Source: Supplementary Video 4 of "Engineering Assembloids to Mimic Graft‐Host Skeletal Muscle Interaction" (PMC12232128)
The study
The authors place human iPSC-derived neuromuscular organoids (the "host") on decellularized mouse diaphragm pre-seeded with human muscle progenitor cells (the "graft"). They culture the two together as an assembloid (NMO-rSkM) and test its function and its response to acute injury with cardiotoxin (CTX, 0.2 µM for 6 h).

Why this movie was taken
To test the muscle compartment with acetylcholine (ACh, 10 µM), which acts directly on muscle receptors. Samples are day-35 assembloids without CTX and others 1, 5 and 20 days after CTX. Green is the calcium dye Fluo-4 (brighter when calcium rises), seen in whole samples under a fluorescence stereomicroscope. The conditions appear to be shown one after another; the first frame is labelled "ACh 10 um" and "NO CTX", the last has no label and is probably the 20-day sample. Acquired at 5 frames per second, stated playback 80 per second; no clock is printed and the moment of ACh addition is not marked in the two frames seen. Scale bar 1 mm.

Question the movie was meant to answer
How does each sample respond to ACh, in movement and in Fluo-4 signal, and does the response differ between conditions?

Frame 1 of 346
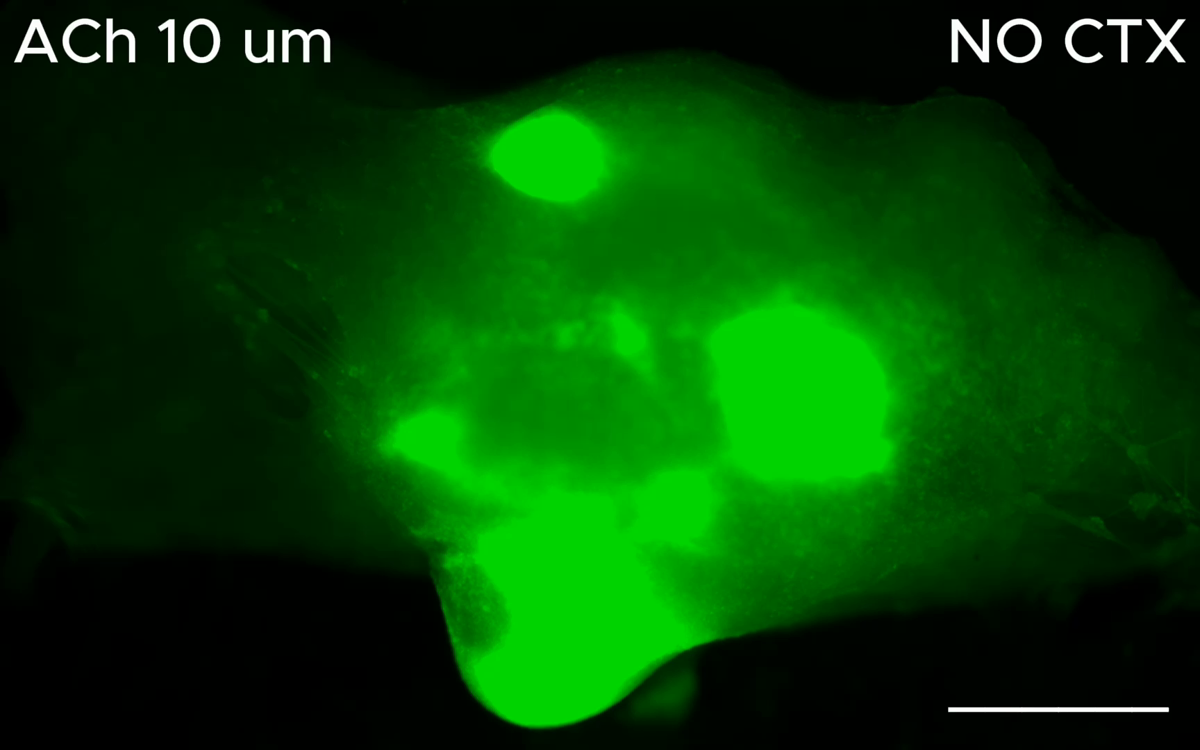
This uninjured assembloid joins two human tissues on one sheet of decellularized mouse diaphragm: muscle grown from seeded progenitors (the graft) and neuromuscular organoids carrying spinal-type neurons and their own muscle (the host). The compact, millimetre-scale masses are probably the organoids, and the dim, speckled sheet around them probably the graft-seeded matrix, although Fluo-4 marks no cell type.

In skeletal muscle generally, motor neurons release ACh onto nicotinic receptors. The receptor channels depolarize the fibre, voltage sensors open ryanodine receptors, and calcium leaving the sarcoplasmic reticulum binds troponin and starts contraction. Added ACh skips the nerve's release step, so it asks whether the muscle itself has receptors, calcium stores and contractile machinery that work together. Neurons can carry ACh receptors too, so a calcium rise accompanied by tissue shortening would point most firmly to muscle. Cardiotoxin destroys muscle membranes, and the later samples should show whether this response is lost and regained.

For now the frame gives only a starting state. Fluo-4 signal is strong in the masses and weak in the sheet, but thick, well-loaded tissue also looks bright, so this is not evidence of activity. The masses are already saturated, so further calcium rises there could be hidden; movement and the dimmer tissue will be more informative.

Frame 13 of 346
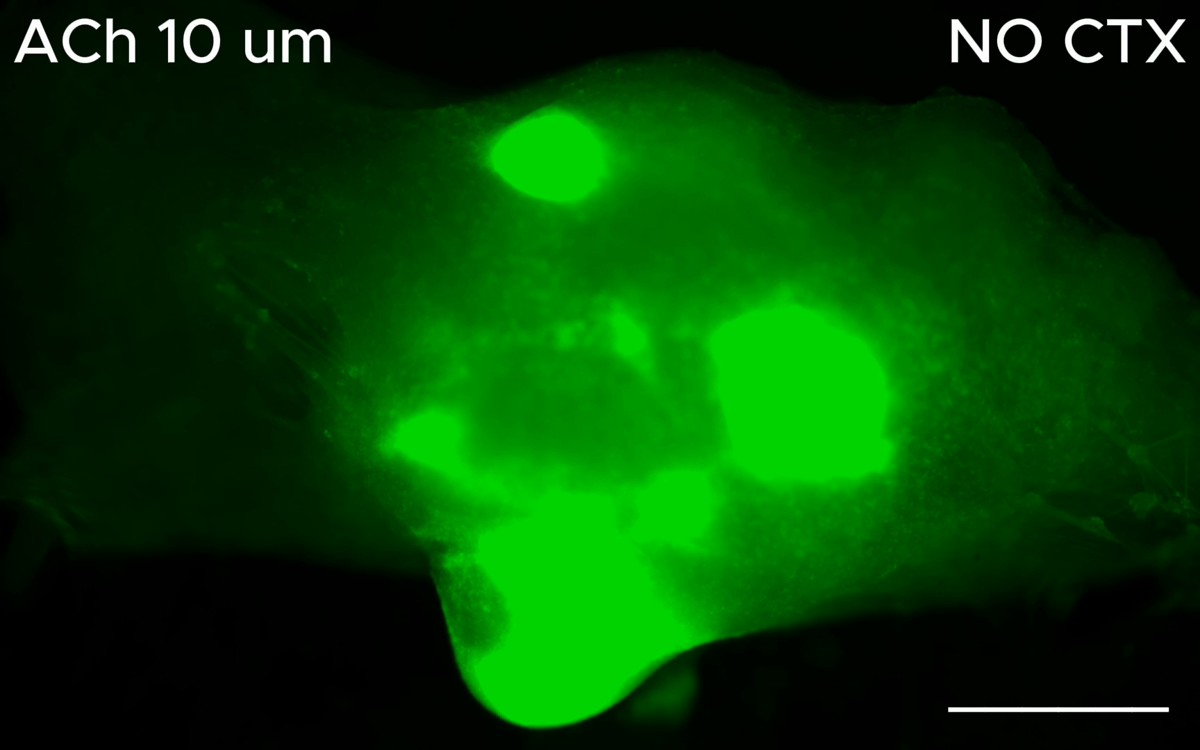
The uninjured assembloid stays at rest: over these 12 frames (about 2.4 s if no recorded frames were skipped), neither the masses nor the sheet between them shortens, and Fluo-4 shows no rise or travelling wave in the unsaturated sheet.

The stillness says something about the baseline. Neuromuscular organoids can twitch spontaneously when their own motor neurons fire, but no such twitch appears here, so a later movement would be easier to attribute to added ACh. The interval is too short, though, to rule out infrequent spontaneous activity.

The muscle has probably not yet met enough ACh. Nicotinic channels open within milliseconds of binding, so any delay would come mostly from adding the drug and its diffusion into millimetre-thick tissue. Because the time of addition is unmarked, a muscle that has ACh but does not respond remains possible, as does a calcium rise hidden inside the saturated masses.

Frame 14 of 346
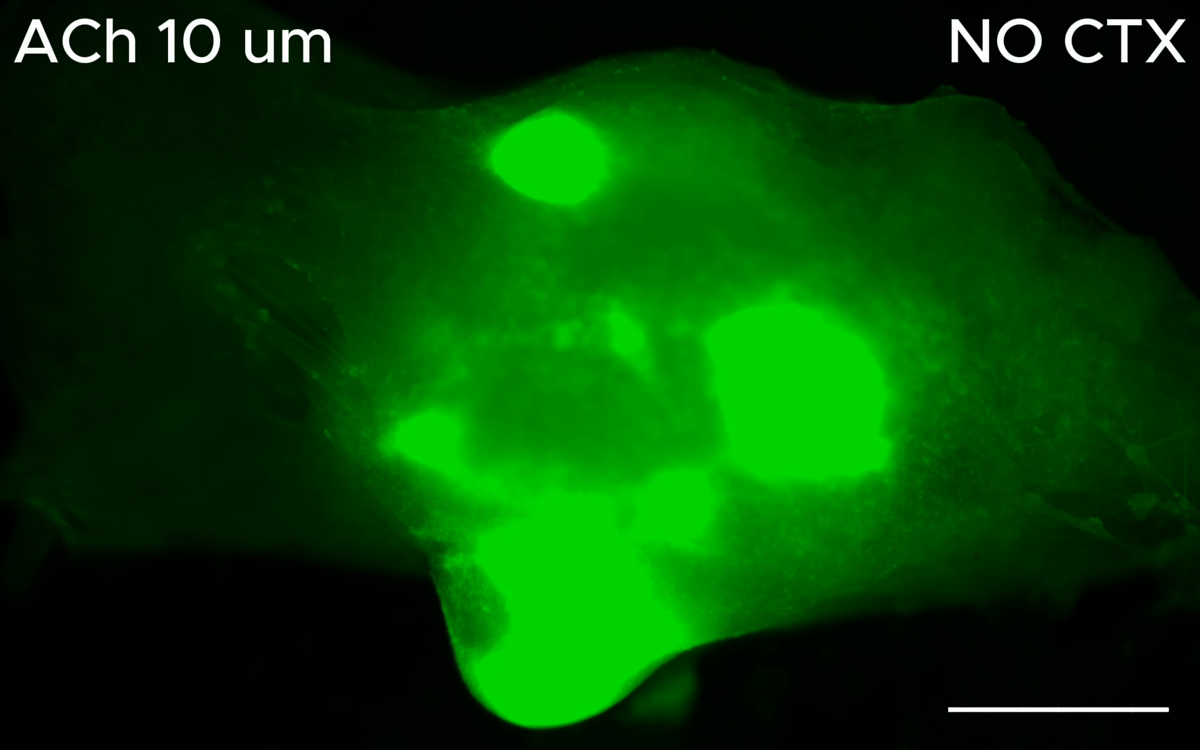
Muscle in the uninjured assembloid begins to contract, probably because ACh has reached it. Within one recorded interval (0.2 s, or longer if frames were skipped), the upper part of the large right-hand mass is pulled inward and up, and the small mass at the upper margin shifts toward it, each by some 10-25 µm. The left side of the sheet creeps inward while the right side moves the opposite way. Two sides converging fits shortening better than drift of the whole sample.

Fluo-4 jumps in the same interval by about 7% across the upper sheet between and above these masses, while the left and right sheet stay within about half a percent. A calcium rise and a pull starting together are what ACh should cause by depolarizing fibres, with release from the sarcoplasmic reticulum driving crossbridges and the matrix passing on the force. The upper sheet also sharpens slightly, so part of its brightening could be a change of height, and the saturated masses still hide any rise of their own.

A motor-neuron-driven twitch, or a push from added solution, remains possible after a single step. Whether the tissue holds this shortening or relaxes is the next test.

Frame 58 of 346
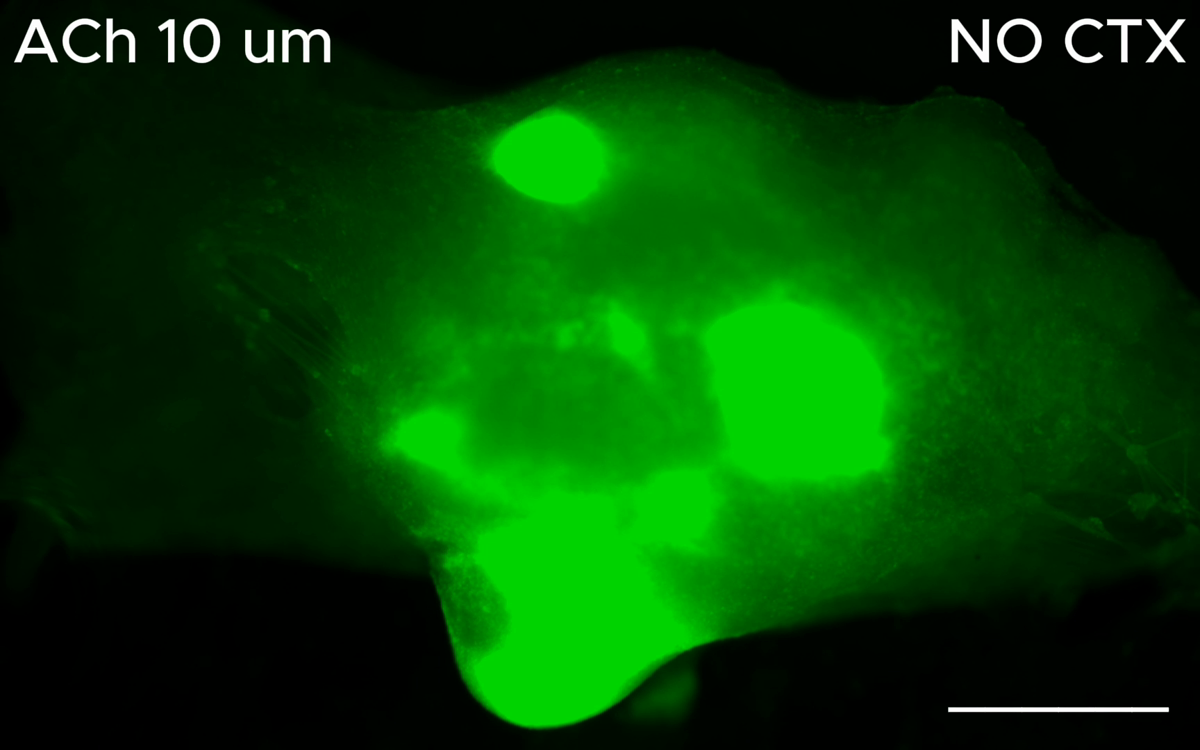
The uninjured muscle completes a slow contraction and begins to relax. Both sides of the sheet keep drawing toward the masses for about 2.6 s after onset (longer if frames were skipped), reaching a mean shortening of roughly 0.6% along the sheet, with the most mobile parts carried 25-30 µm. By the end of the interval nearly 40% of that shortening has been given back. A push from added fluid would not normally make opposite sides converge, build for seconds and then retreat.

Fluo-4 in the upper sheet peaks about 8% above rest within 2 s and falls to about 1.5%. Bleaching cannot raise signal, and the dye fades well ahead of the mechanical relaxation, so a change of tissue position alone does not explain it. Calcium leading force is the order expected in muscle: the sarcoplasmic reticulum takes calcium back first, while crossbridges and a stretched matrix let go later.

The time course is far slower than a nerve-driven twitch, with no repeated pulses. ACh remaining in the bath, and reaching fibres at different depths at different times, would probably smear the response; receptor desensitization could then end it, since its reported time course in muscle receptors runs from milliseconds to minutes (PMC7506097).

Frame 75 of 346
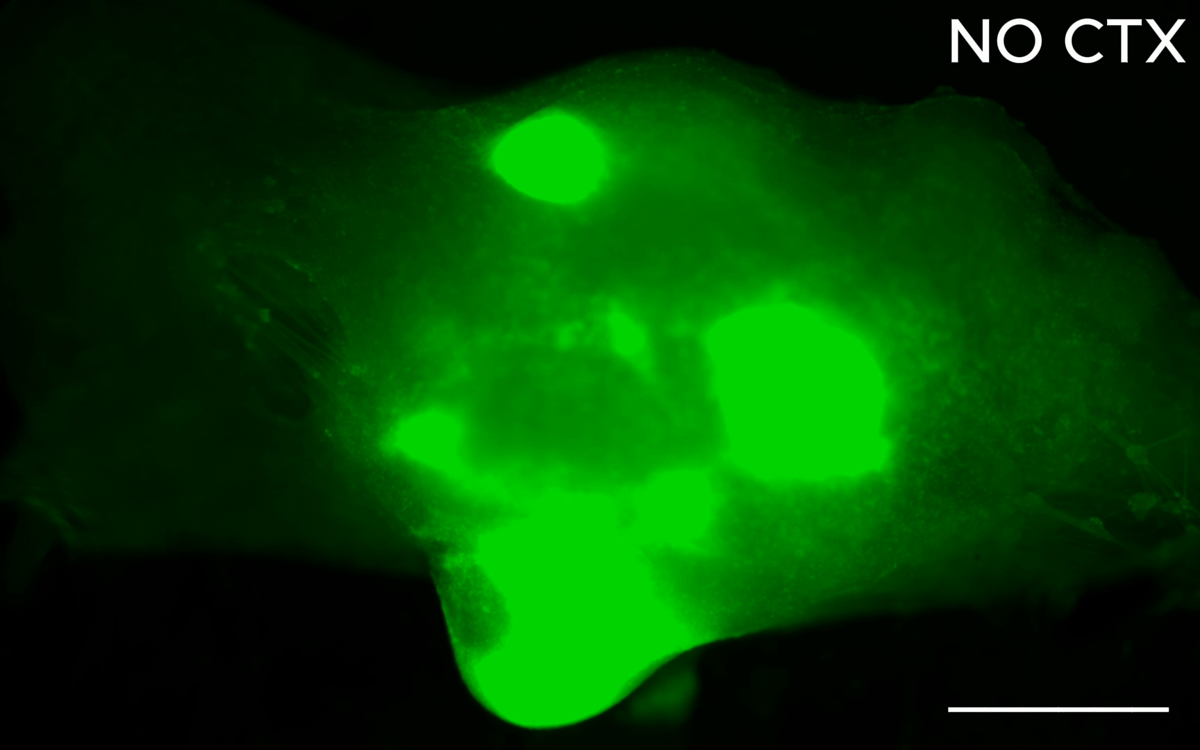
The uninjured muscle keeps relaxing, now very slowly. Over a further 3.4 s or so (longer if frames were skipped), shortening eases from about 0.37% to 0.32%, the two sides of the sheet moving a micrometre or less outward, and Fluo-4 in the upper sheet settles from about 1.5% to about 0.5% above its resting level. No new twitch appears.

Calcium is thus almost fully recovered while roughly half of the peak shortening remains. A residual contracture in immature fibres, whose calcium pumps and crossbridges may be slow, could hold it, but so could a matrix that creeps back passively or a lasting shift caused by the pull or by added fluid. The completed dye transient makes sustained full activation of the muscle unlikely.

The ACh label disappears partway through, with no tissue change at that moment. It may be only a timed caption, so it does not show that the drug was removed, and it gives no reliable time of addition.

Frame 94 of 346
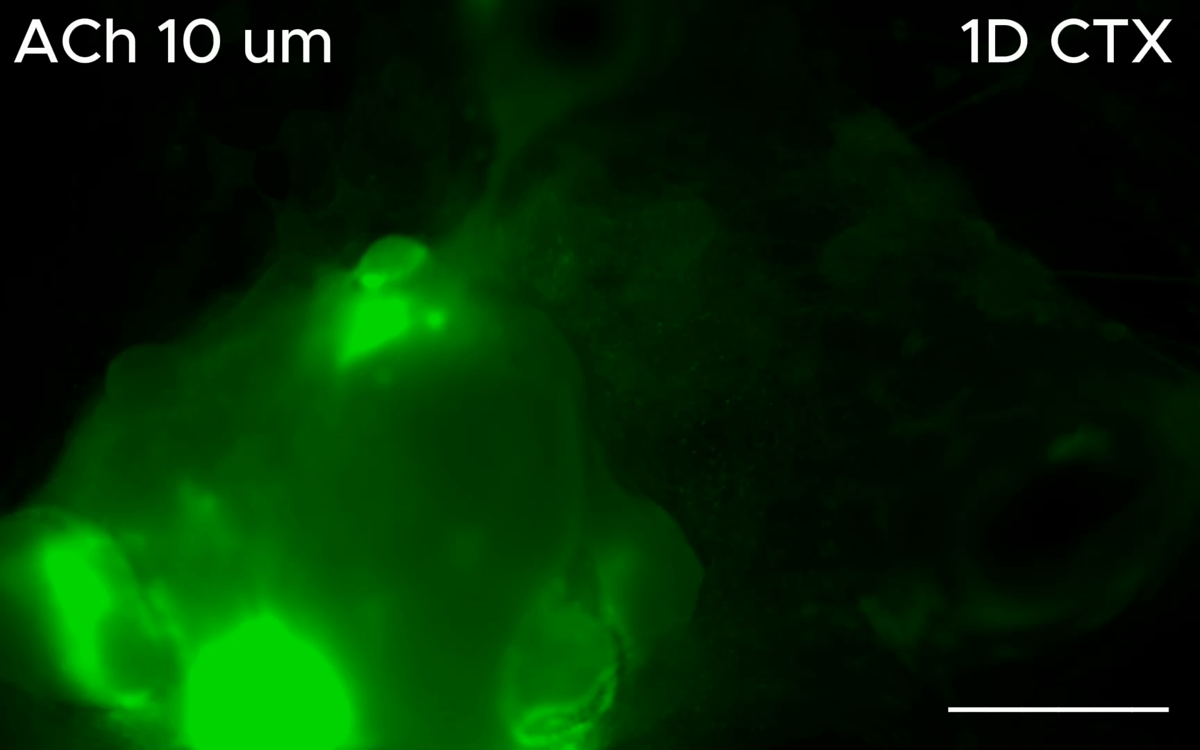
The movie now turns to a different assembloid, one day after cardiotoxin, so none of the difference from the last frame is a response to ACh. In muscle generally, this toxin disrupts the fibre membrane, and calcium flooding in drives overcontraction and necrosis within hours. Muscle stem cells and nerves are largely spared, and at one day debris is still being cleared and little new muscle has formed.

Fluo-4 stays bright in a few compact masses, probably organoid tissue, while the surrounding sheet is much dimmer than in the uninjured sample. Fibres with torn membranes cannot retain the dye, so loss of living graft muscle would fit. Different loading, thickness or exposure would look the same, however, and one frame of one sample cannot separate them.

If the toxin removed working fibres, ACh should now produce little shortening or calcium rise. The large dim lobe and sheet are unsaturated, so a rise could show there.

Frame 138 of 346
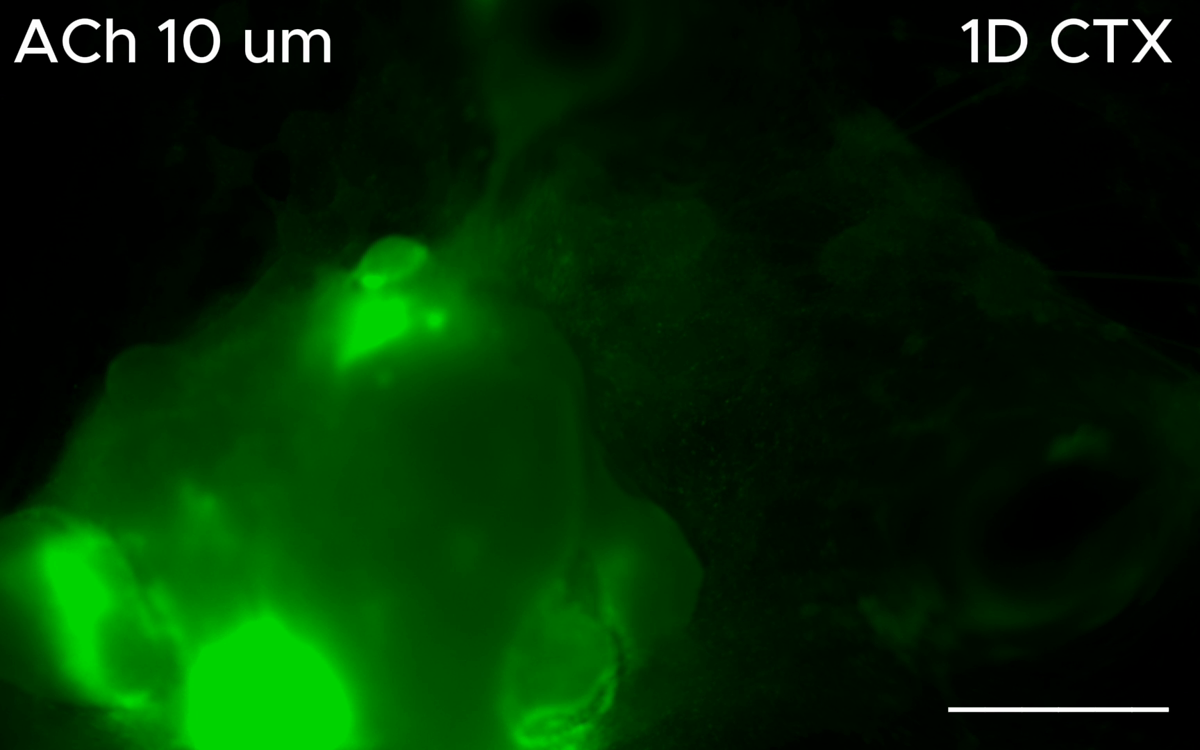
The injured assembloid gives no contraction or calcium rise over about 9 s (longer if frames were skipped). About 5 s into this clip the tissue is nudged by only 1-3 µm, and Fluo-4 steps down by less than 1% in the sheet and lobe. Such a small dip with no later build-up is probably added solution reaching the sample, not muscle; the two sides of the sheet do not then converge, and no wave follows.

This is what one would expect if cardiotoxin has left few fibres able to hold a membrane potential. Without it, ACh can open surviving receptors but cannot trigger organized calcium release and contraction. Spared neurons could not restore movement, since they too need working fibres.

The contrast with the uninjured sample is now substantial: there the sheet shortened by about 0.6% with a clear Fluo-4 transient, whereas any strain here stays below about 0.1%. The silence does not yet prove fibre loss, because ACh delivery is inferred only from the nudge, saturated masses could hide a calcium rise, and this is a different sample with much dimmer tissue.

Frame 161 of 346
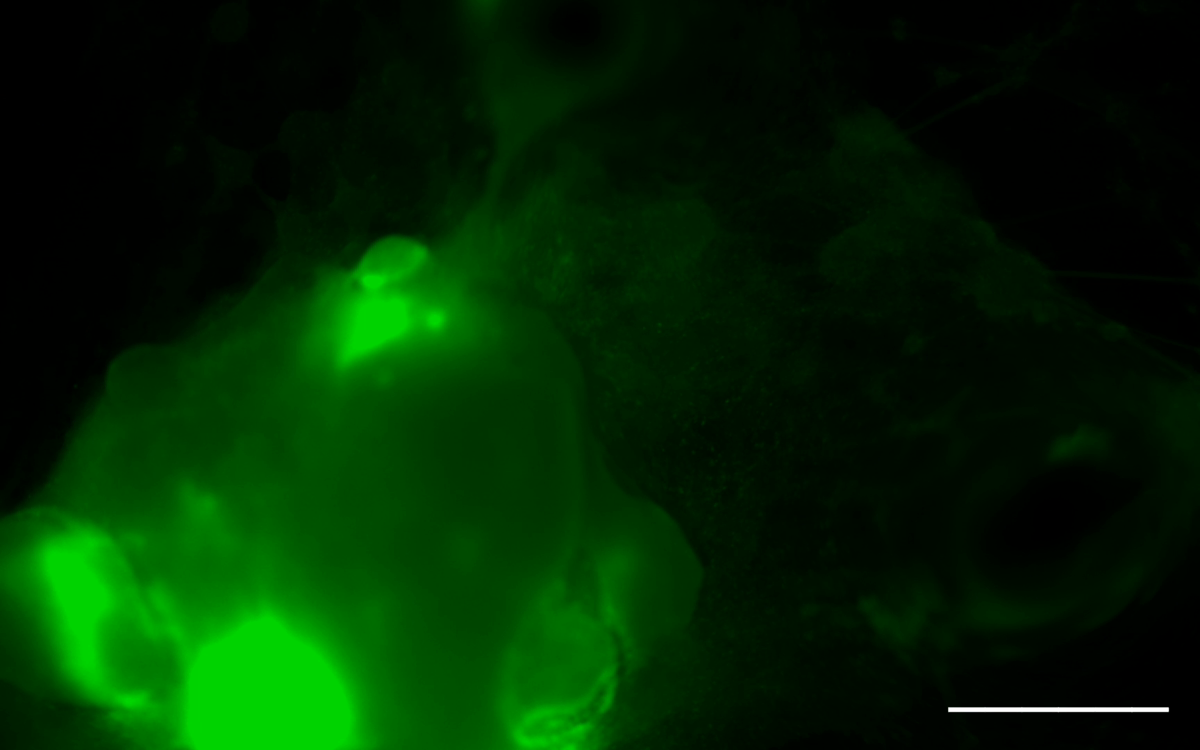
The injured assembloid still does nothing measurable: over another 4.6 s or so (about 13 s in all if no recorded frames were skipped), the organoid masses keep their outlines, and Fluo-4 neither rises nor spreads through the unsaturated lobe and sheet.

The longer silence makes a merely delayed response less likely, since the uninjured sheet had reached its peak shortening within a few seconds of onset. Surviving fibres would need both intact membranes and calcium stores to answer ACh, and one day after cardiotoxin either could be missing. Spared progenitors would probably not substitute, because before they fuse and mature they lack the organized machinery for contraction. In rat engineered muscle, a longer cardiotoxin treatment also destroyed nearly all muscle within a day of washout while Pax7 transcripts persisted (PMC6996344).

The ACh caption again disappears mid-clip without any tissue change, and the injury label follows. That repetition supports reading the captions as editing, not as a record of drug addition or removal.

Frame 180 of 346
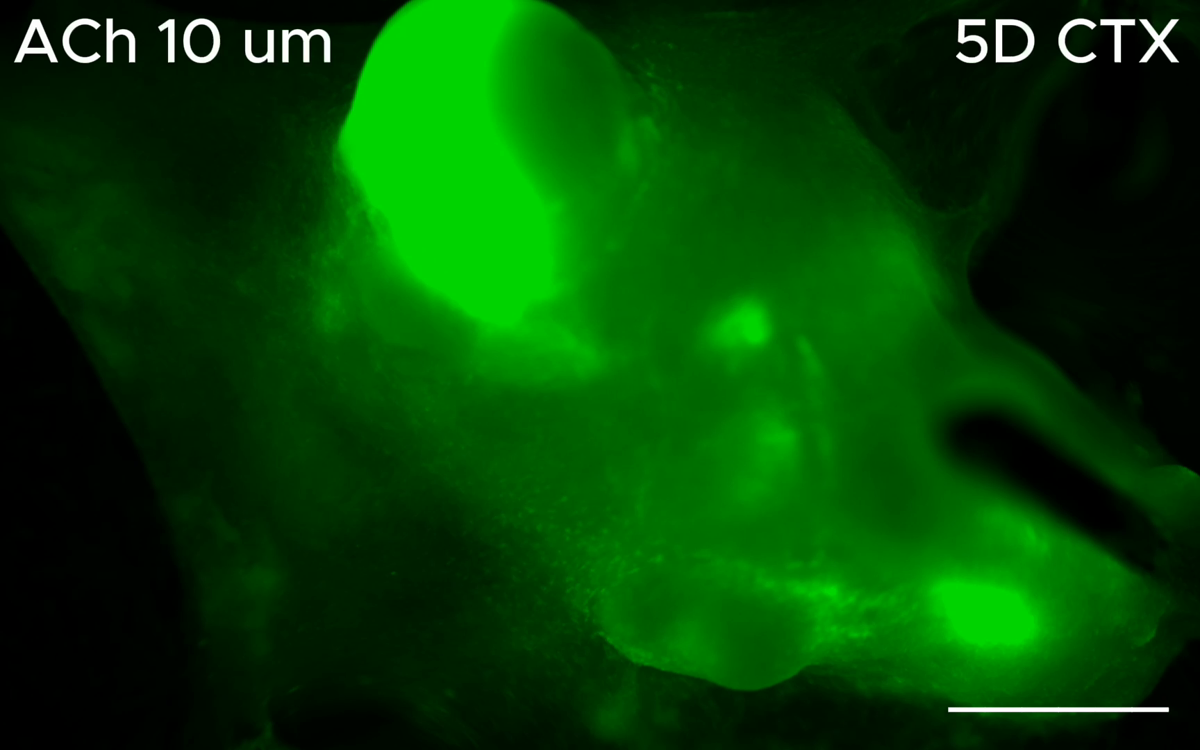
The movie now turns to another assembloid, five days after cardiotoxin, so its differences from the one-day sample are not a response to ACh. In mouse muscle, by this stage, activated stem cells have divided and many have fused into thin new fibres; human cells in culture may be slower.

The sheet between the organoid-like masses gives more Fluo-4 signal than at one day, with many small bright specks near the lower lobe. More living, dye-retaining cells would fit early repair, but Fluo-4 cannot tell progenitors from new fibres or neurons, and loading, thickness or milder damage could differ between samples.

Regenerating fibres generally carry fetal-type ACh receptors spread over their surface, so they may sense ACh before they can contract strongly. A calcium rise with little shortening would therefore be plausible here. Much of the sheet is unsaturated and could show it, although the largest mass is mostly saturated.

